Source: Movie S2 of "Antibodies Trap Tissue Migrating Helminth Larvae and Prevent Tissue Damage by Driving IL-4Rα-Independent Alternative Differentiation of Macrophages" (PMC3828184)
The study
The authors work with the intestinal nematode Heligmosomoides polygyrus bakeri, a natural parasite of mice, and test how antibodies, Fc receptors and complement act in immunity to its larvae.

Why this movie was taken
It compares co-cultures of larvae (infective L3 in the standard assay) with mouse bone marrow-derived macrophages, from wild-type (C57BL/6) or FcRγ−/− mice (no activating Fc receptors). Immune serum (IS) came from C57BL/6 or FcRγ*C3−/− mice (the latter lacks complement component 3; it is probably the serum labelled "IS C3−/−"). After 24 h, suspensions were put under a cover slip and filmed at once. Transmitted light, 10× objective, no fluorescent marker. Conditions seem to follow one another as clips with overlaid text; the last reads "FcRgamma−/− IS C3−/−". The first frame has no readable label, so its condition is unsure. The methods give 20 frames, 3 s apart (60 s), per series; playback was edited in iMovie, so real time per movie frame is unknown. No clock or scale bar is visible in the frames checked.

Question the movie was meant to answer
Do the larvae's movement and the position of macrophages relative to them differ with macrophage genotype and serum, and how?

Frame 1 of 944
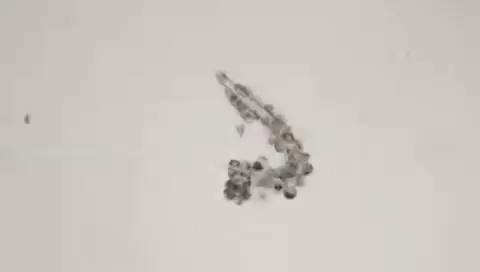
A multicellular parasite is meeting host cells far too small to swallow it: a *Heligmosomoides* larva, probably an infective L3, after 24 h with mouse bone marrow-derived macrophages. The larva moves by contracting longitudinal body-wall muscle against a pressurised body cavity inside a tough, flexible cuticle. Macrophages cannot engulf such a target whole, but they can attach to it and surround it. In general, two kinds of tether could hold them: antibody on the larval surface, gripped by Fc receptors (the activating ones need FcRγ), and complement C3 fragments, gripped by complement receptors. Removing FcRγ from the macrophages, C3 from the serum, or both, tests which tether matters for adherence and whether the larva is then slowed.

Here adherence is already extensive. Rounded macrophages pack along most of the larva's bent body, several deep in places, and gather in a dense clump around the far end of the bend, while the opposite, tapering tip is nearly bare. Almost no cells lie free nearby, so they have probably been captured by the larva and one another rather than settling beside it by chance. The condition is unlabelled, so I can't yet assign the tether. A single still also cannot tell whether this larva is immobilised, nor whether it is alive.

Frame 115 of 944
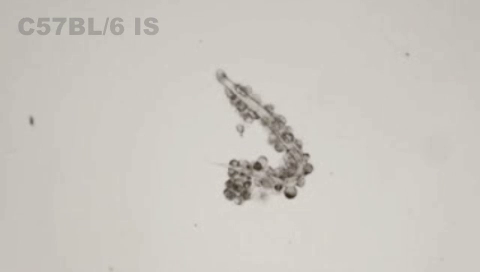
The larva stays immobilised under its macrophage coat throughout this stretch, now labelled C57BL/6 IS: wild-type macrophages with immune serum. Its bend, bare tip and coated flank hold position while a loose particle nearby drifts and turns, so time is passing and the larva is not flexing. The macrophages also keep their places along the body and in the clump, so attachment is stable on this timescale.

A fine spike projecting beyond the clump is probably the tail, which would make the blunter, nearly bare tip the head and mean that cells gather most densely near the tail.

With FcRγ and presumably C3 both present, antibody and complement tethers could each contribute. Stillness might come from the mechanical load of bound cells or from macrophage products acting on larval muscle; arginase-derived metabolites are one candidate. Death is also possible, since a motionless larva may be paralysed, resting or dead.

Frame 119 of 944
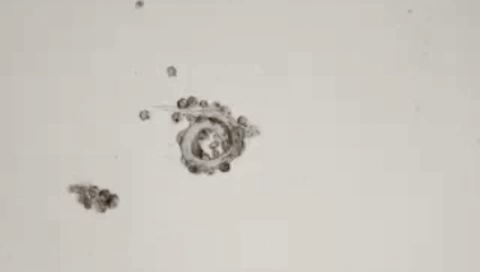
This is a different larva in a new clip, so the change from an open bend to a tight coil is not a movement by the first worm, which held its pose until the cut. The new larva is curled into a ring with its fine tail projecting. Coiling needs longitudinal muscle to shorten more along one side than the other, but a single moment cannot tell active coiling from a fixed posture.

Macrophages are attached here too, around the outside of the coil, beside the tail and apparently in its central space, though smooth cuticle shows between them and the coat looks thinner than on the first larva. Several single cells and one compact cluster lie free of the worm. The cluster shows that macrophages can clump without touching a larva, by sticking to one another or perhaps after being shed. No label is readable yet, so the sparser coat cannot be assigned to a genotype or serum, and it may only be larva-to-larva variation.

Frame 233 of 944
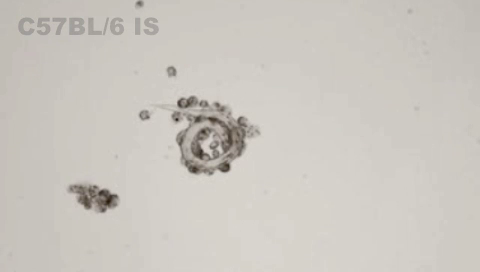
The second larva holds its coil throughout, so the ring is a sustained posture rather than a coiling movement caught midway. It carries the same label as the first, C57BL/6 IS, so its thinner coat cannot come from missing FcRγ or C3. Coverage evidently varies between larvae within one condition, and even a partial coat can accompany immobility.

The bound macrophages keep their places around the ring, and the fine tail does not sweep. Strain from cells clamping neighbouring turns together could help hold the coil, as could muscle held in contraction or paralysed, but stillness cannot separate these from death. The free cells and the separate cluster also stay put, including the single cell just off the tail tip, so no recruitment is visible. Macrophages typically crawl only about a micrometre per minute, too little to notice in a clip this short. Nothing clearly drifts here, so this stillness is weaker evidence than the first larva's.

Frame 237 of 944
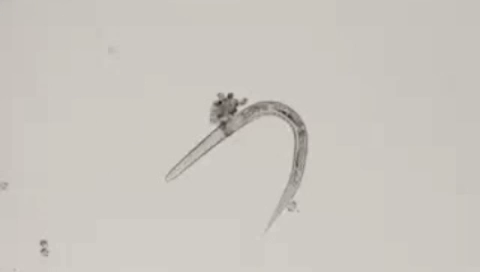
A third larva now appears in a new clip, so the coil has not opened; the second worm kept its pose to the cut. On this larva adherence is local rather than a coat. One tight macrophage clump sits beside the body a little over a quarter of the way back from the blunt, probable head end, and one or two cells lie against the tail, leaving nearly all the cuticle bare.

With cells out of the way, anatomy shows. The darker granular core behind the clump is probably the intestine, whose cells store reserves. The clear front segment is probably the pharyngeal region. Larvae filmed without macrophages in another movie of the same study have a similarly clear front, so this looks like normal anatomy rather than damage by the cells or cuticle from which the body has pulled back. The sharp dark edge at the clump may simply be macrophages lying over the body.

A focal clump could mean a local patch of ligand, such as antibody bound to material from the excretory pore, or one early cell recruiting others. No label is readable, so the sparse binding cannot yet be tied to a missing tether, and this moment is too brief to judge movement.

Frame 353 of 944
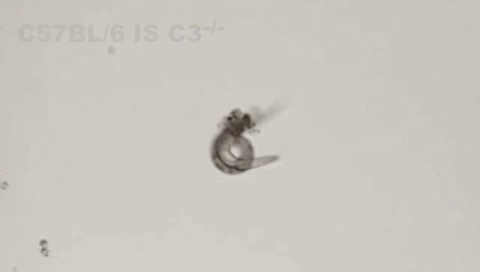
This larva is alive and strongly motile. It barely shifts at first, then its tail crosses the front of the body and sweeps round past the clump as the open bend tightens into a ring. The tail also leaves the focal plane, so the worm bends in three dimensions. The free cells nearby stay put, which rules out flow and points to uneven body-wall muscle contraction.

The label gives wild-type macrophages with immune serum presumably lacking C3. The clump holds its site on the cuticle throughout, and the cell near the tail rides at least most of the sweep, so these are real attachments that do not need serum C3. Antibody gripped by Fc receptors could provide them, though macrophages can also make C3 themselves. A few firm contacts do not restrain the worm, which fits C3 promoting a denser, immobilising coat, but this is one larva.

The clear front segment curls, straightens and curls again while the ring beside it stays closed, so it is muscled living body with its own local control of bending.

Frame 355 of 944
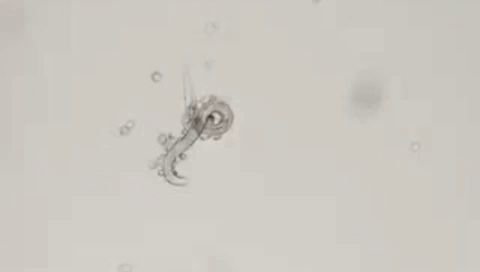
A fourth larva now appears in a new clip, so the third worm did not uncoil; it was still in a ring just before the cut. On this larva, macrophages bind as scattered single cells and small groups along the pale, hooked stretch and around the edge of the coil. That pattern falls between the earlier dense coat and single focal clump, and suggests many separate attachments rather than one growing aggregate. Several rounded cells remain free nearby.

The pale hook is probably one end of the body, clear because it holds little granular intestine. A faint spike of two thin converging lines with nothing visible between them projects where the hook meets the coil, and could be a loose sheath extending past the opposite end. Infective larvae of related nematodes stay enclosed in such a retained cuticle until they enter the host (in Haemonchus, PMC2880303). If so, some macrophages may be gripping a layer the worm can discard. A clear, fine tail is the alternative.

No label is readable, so neither tether can be assigned, and this moment cannot show whether the larva moves.

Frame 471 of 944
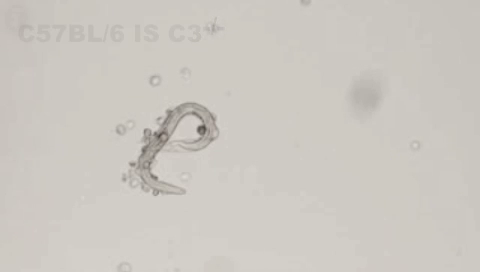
The fourth larva is alive and vigorous. It unwinds its tight ring, closes part-way again, opens into a broad bracket, then curls back into a loop, while free cells nearby stay put. Such repeated changes in curvature need alternating contraction of opposing body-wall muscle. The label is again wild-type macrophages with C3-deficient serum.

Many macrophages ride along the swinging body, and one dark rounded cell or small cluster keeps its place inside the bend. Attachment therefore survives strong bending without serum C3, probably through Fc receptors, yet this moderate load does not restrain the worm. Both larvae in this condition move, whereas both with complete immune serum were still, supporting a C3 role in immobilisation. The coated flank also overlaps a free pair of cells without carrying it off, but that pair is blurred and may lie at another depth, so this does not test capture.

A loose sheath is now clear at one end. The body's rounded tip stops well short of the point of a transparent, tapering envelope, and the envelope stands away from the body as it bends. This is most likely the retained second-stage cuticle, though a new moult begun in culture is possible. Macrophages on a sheathed larva may touch the old cuticle rather than the living surface.

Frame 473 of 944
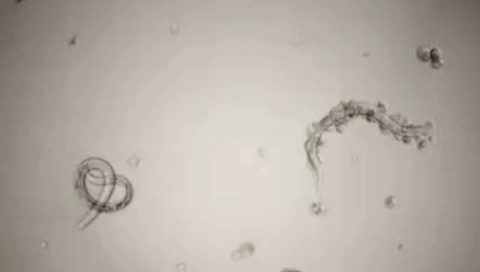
A new clip begins here, so the fourth larva has not coiled up and shed its cells; it was still looped, with macrophages attached, just before the cut. The field now holds two neighbours with very different coats. One larva lies in a double loop with its clear, narrow end projecting, and its cuticle is smooth and almost free of macrophages. Near it, macrophages stud most of a second, bent larva, whose wrinkled outline narrows to a fine filament ending at a small cell cluster.

The wrinkling and the filament resemble the loose sheath on the previous worm, here apparently crumpled and drawn out to a thread beyond the body. If so, macrophages may be gripping a layer the larva can leave behind, carrying bound antibody and cells away from the living surface. A damaged larva, or an empty sheath under the cells, cannot be excluded from one moment. The contrast between neighbours suggests that the larvae themselves differ, since both shared one suspension of cells and serum.

No label is readable, so genotype and serum remain unknown, and movement cannot yet be judged.

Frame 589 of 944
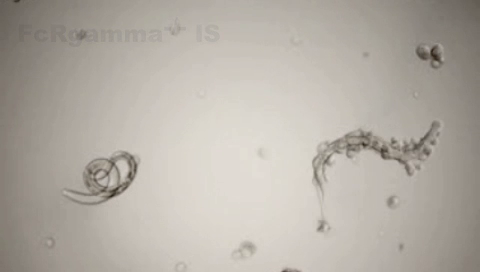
Both larvae are alive, and the cell-studded one bends strongly under its load, so a muscled body lies beneath the cells. It raises and hooks its thicker end, folds it down, swings its filamentous end out until the body is nearly straight, then arches again. The looped larva moves less, swinging its projecting end and tightening its coil. Free cells hold position, so muscle rather than flow drives this.

The label is FcRγ−/− macrophages with complete immune serum. Many cells ride the bending body, and the cluster at the filament's tip travels with it, so firm adherence does not require activating Fc receptors. C3 fragments held by complement receptors are the likely tether, though the inhibitory FcγRIIB can also bind antibody without FcRγ. Motility under this coat suggests that load alone does not immobilise; FcRγ signalling may be needed too.

The nearly bare neighbour shows that larvae differ within one preparation. The filament swings with the coated worm as a thin extension of it, which fits a loose sheath still worn and offering cells a different surface. Larvae may also differ in surface antigen: in a related sheep nematode, individual L3 display only one of several forms of a surface carbohydrate (PMC2742895).

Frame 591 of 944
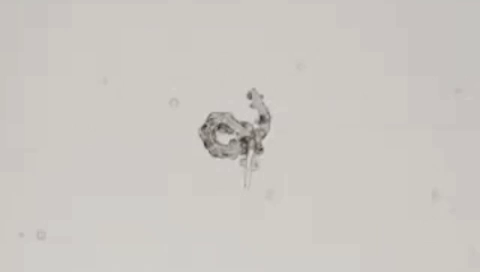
A sixth clip begins here with another larva, so neither worm from the last preparation coiled into this shape; both were still in their own field at the cut. Macrophages coat this larva over much of its ring, line part of the central space and gather thickly where the body crosses itself. Cells wedged there could bind neighbouring turns together, though the coil's folds may simply trap them. Along the ring many cells seem to merge into a lumpy, angular outline, perhaps because they have spread on the surface, while on the free hooked end a few stay as separate rounded knobs.

The other projecting end is a clear, narrow taper, bare toward its tip. Its parallel edges and lack of visible contents fit a loose sheath extending past the body, or simply a transparent tail.

Few free cells surround the worm, which fits extensive capture but could also reflect local cell density. No label is readable, so the tether stays unassigned, and one moment cannot show whether this coat restrains the larva.

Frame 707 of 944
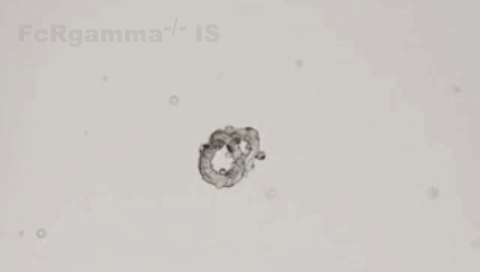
This larva is alive and keeps flexing its whole body beneath a substantial macrophage coat. Within the first few seconds the knobbed end folds across the ring and flicks back. The ring then widens and the knobbed end swings out to the opposite side. The body recoils, opens into a C and closes into a tight double loop, while free cells hold position. Alternating contraction of opposing body-wall muscle drives this, so cells at the crossing were not locking the turns together.

Macrophages ride the bends and no newly freed cells appear, so adhesion withstands repeated strain. The label is again FcRγ−/− with complete immune serum, making complement receptors gripping C3 fragments the probable tether. All three larvae seen in this condition move, two of them well coated, whereas both wild-type/IS larvae were still. Adherence and immobilisation therefore look separable: FcRγ signalling may make bound macrophages disabling, though few larvae are shown.

The clear taper stays fairly straight as the coated body curls, which fits a sheath extension lacking muscle but does not prove it.

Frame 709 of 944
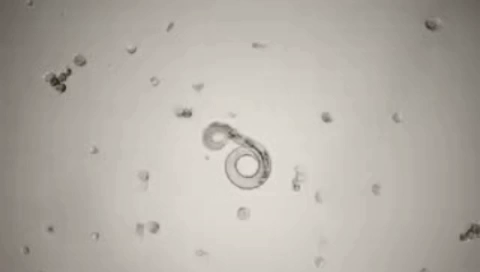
The macrophages around this larva have almost entirely failed to attach to it. This is a new worm in a new clip, so the previous coated larva has not shed its cells; it was still looped and studded at the cut. The new larva holds one end in a wide ring and the other in a smaller coil lying out of focus, so its body spans some depth. Its cuticle is smooth and essentially bare, while many rounded macrophages lie free nearby, singly and in clusters. Cells are therefore not scarce here, and they can still stick to one another, which points to a missing tether on the larva rather than a general loss of stickiness.

The dark, granular band along the stretch between the coils is probably intestinal contents or reserves, although a small cell near the smaller coil cannot be excluded.

No label is readable. Conditions have come in pairs of clips, so this may be FcRγ−/− with C3-deficient serum, where both main tethers would be absent. Movement cannot yet be judged.

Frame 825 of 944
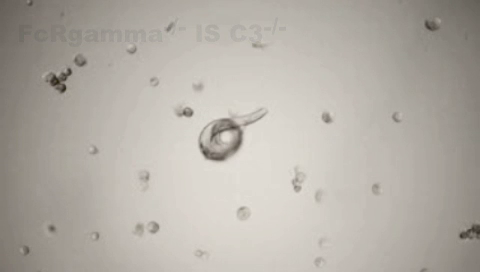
This larva is alive and highly motile, and macrophages still have not bound it. The label now confirms FcRγ−/− macrophages with C3-deficient serum, so both main tethers are probably missing. The larva opens its paired coils, winds into one ring, extends a long clear end, hooks that end, then coils again with it swung to the opposite side. Such reversals need alternating contraction of opposing body-wall muscle; the free cells hold position, ruling out flow.

The dark granules bend with the body and stay inside its smooth outline, so they are intestinal, not the attached cell I had allowed for. The moving end overlaps a faint cell without carrying it off, but that cell is blurred and may lie at another depth, so failed capture on contact is suggested rather than shown.

Since cells bound when either FcRγ or serum C3 was absent, the two routes probably back each other up. But one FcRγ−/−/IS larva was also nearly bare, and this is a single worm.

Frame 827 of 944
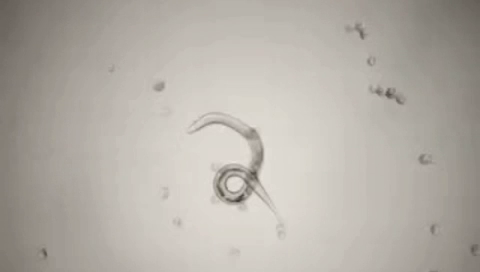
Macrophages have again left a larva almost uncoated, this time a new worm in a new clip; the previous larva was still in its coil at the cut, so it has not unwound. The cuticle is smooth around the ring and along the arched free end. A few faint cells beside the ring are blurred while the ring is sharp, so they probably lie at another depth rather than gripping it. One cell sits at the fine tail tip and could be attached or merely near. Free cells look sparser than in the last clip, making bareness alone weaker evidence for a missing tether.

The clear front stretch gives way to darker contents, plausibly where pharynx meets intestine. A faint rounded cell overlaps the body just there, so the abruptness of the change may belong to the cell rather than to the gut.

No label is readable; the pairing of clips suggests FcRγ−/− with C3-deficient serum. Movement cannot yet be judged.

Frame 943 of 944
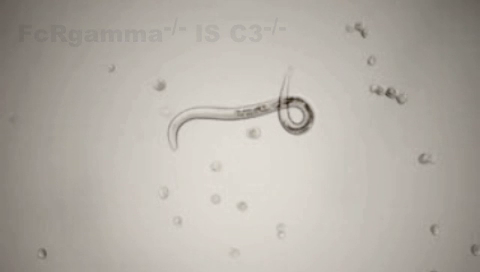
The larva is alive and motile, and it leaves every nearby macrophage behind. It folds its clear front end over the ring, bringing the tip onto or over a free cell, then swings away and shifts the whole ring several cell widths. The front keeps bending while the rear stays coiled, so body-wall muscle can act regionally. The cells beside the ring, at the tail tip and over the gut boundary stay where they were, so they were never firmly attached. The clear-to-granular change persists once that last cell is left behind, so pharynx meeting intestine remains plausible.

The label confirms FcRγ−/− with C3-deficient serum, where both larvae are bare and active. Across the movie, either tether alone can support some adherence, but only wild-type/IS larvae are still. Immobilisation therefore probably needs FcRγ and serum C3 together, though there are few, possibly selected larvae, and stillness does not prove killing.

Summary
A larva bends by contracting body-wall muscle against its pressurised body cavity. Macrophages too small to engulf it can attach to its surface, probably through Fc receptors binding antibody and complement receptors binding C3 fragments. Eight clips show nine larvae after 24 h of co-culture. Each clip steps through about 20 images, one every six movie frames, so with the stated 3 s spacing each covers about one minute.

- Wild-type, complete immune serum (1–about 236): one heavily and one more thinly coated larva hold their postures; their outlines change by about 1% or less between successive images.
- Wild-type, serum labelled C3−/− (237–about 472): one larva carries a focal clump and few other cells, the other scattered cells. Both bend strongly, and most attached cells ride along.
- FcRγ−/−, complete serum (473–about 708): two larvae flex under substantial coats; a third, nearly bare, moves less (median outline change about 6% per image, against 17–52% in the other moving larvae of the movie).
- FcRγ−/−, C3−/− serum (709–943): both larvae are essentially bare and active, and leave nearby cells behind.

Macrophages are already attached when filming starts, so the movie shows adhesion holding under strain, not how the coats formed.

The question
Yes, both differ, but the movie answers only partly. Only wild-type macrophages with complete serum accompany still larvae (1–115, 119–233). Removing serum C3 leaves cells attached but larvae motile (237–353, 355–471). Removing FcRγ also permits adherence with motility (473–589, 591–707). Removing both leaves larvae bare and moving (709–825, 827–943). Either route therefore probably supports some adherence, while immobilisation seems to need both. Each condition has only two or three larvae, coating varies within conditions, and clips may be selected. This movie has no no-serum or no-macrophage control; in a companion movie, larvae in control medium without macrophages thrash continuously, so culture alone need not still them. Without a viability test, stillness cannot be equated with killing, and the mechanism remains unshown.

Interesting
1. A coated larva can still bend strongly (473–589, 591–707). Load alone may not immobilise; FcRγ signalling might release products that disable muscle. Moderate confidence: the stillest coat here was also the densest, but in a companion movie some larvae well coated by arginase-1-deficient macrophages keep bending while those with control macrophages barely move. Other work found arginase-1 dispensable for trapping larvae in mice (PMC10109486). Match larvae for bound cell number, score bending, then block macrophage products or transfer their medium to bare larvae.

2. Neighbours in one preparation differ greatly (473–589), and some larvae wear a loose sheath. One neighbour is studded, the other nearly bare. The sheath is clearest on the wild-type/C3−/− larva (355–471), whose rear end stops short of a transparent envelope; on the studded larva, wrinkling and a filament suggest the same. It may offer different ligands, and shedding might remove them. Larvae could also differ in surface antigen, as individual L3 of a related nematode do (PMC2742895). Stain antibody and C3 on sheathed and artificially exsheathed larvae, then add macrophages.

3. One tight clump stays at a single site a little over a quarter of the way back from the probable head (237–353). It could mark a ligand-rich patch, perhaps near the excretory pore, or chance capture followed by cell-to-cell clumping. Low confidence, from one larva. Map clump sites across many larvae and co-stain antibody with a pore marker.

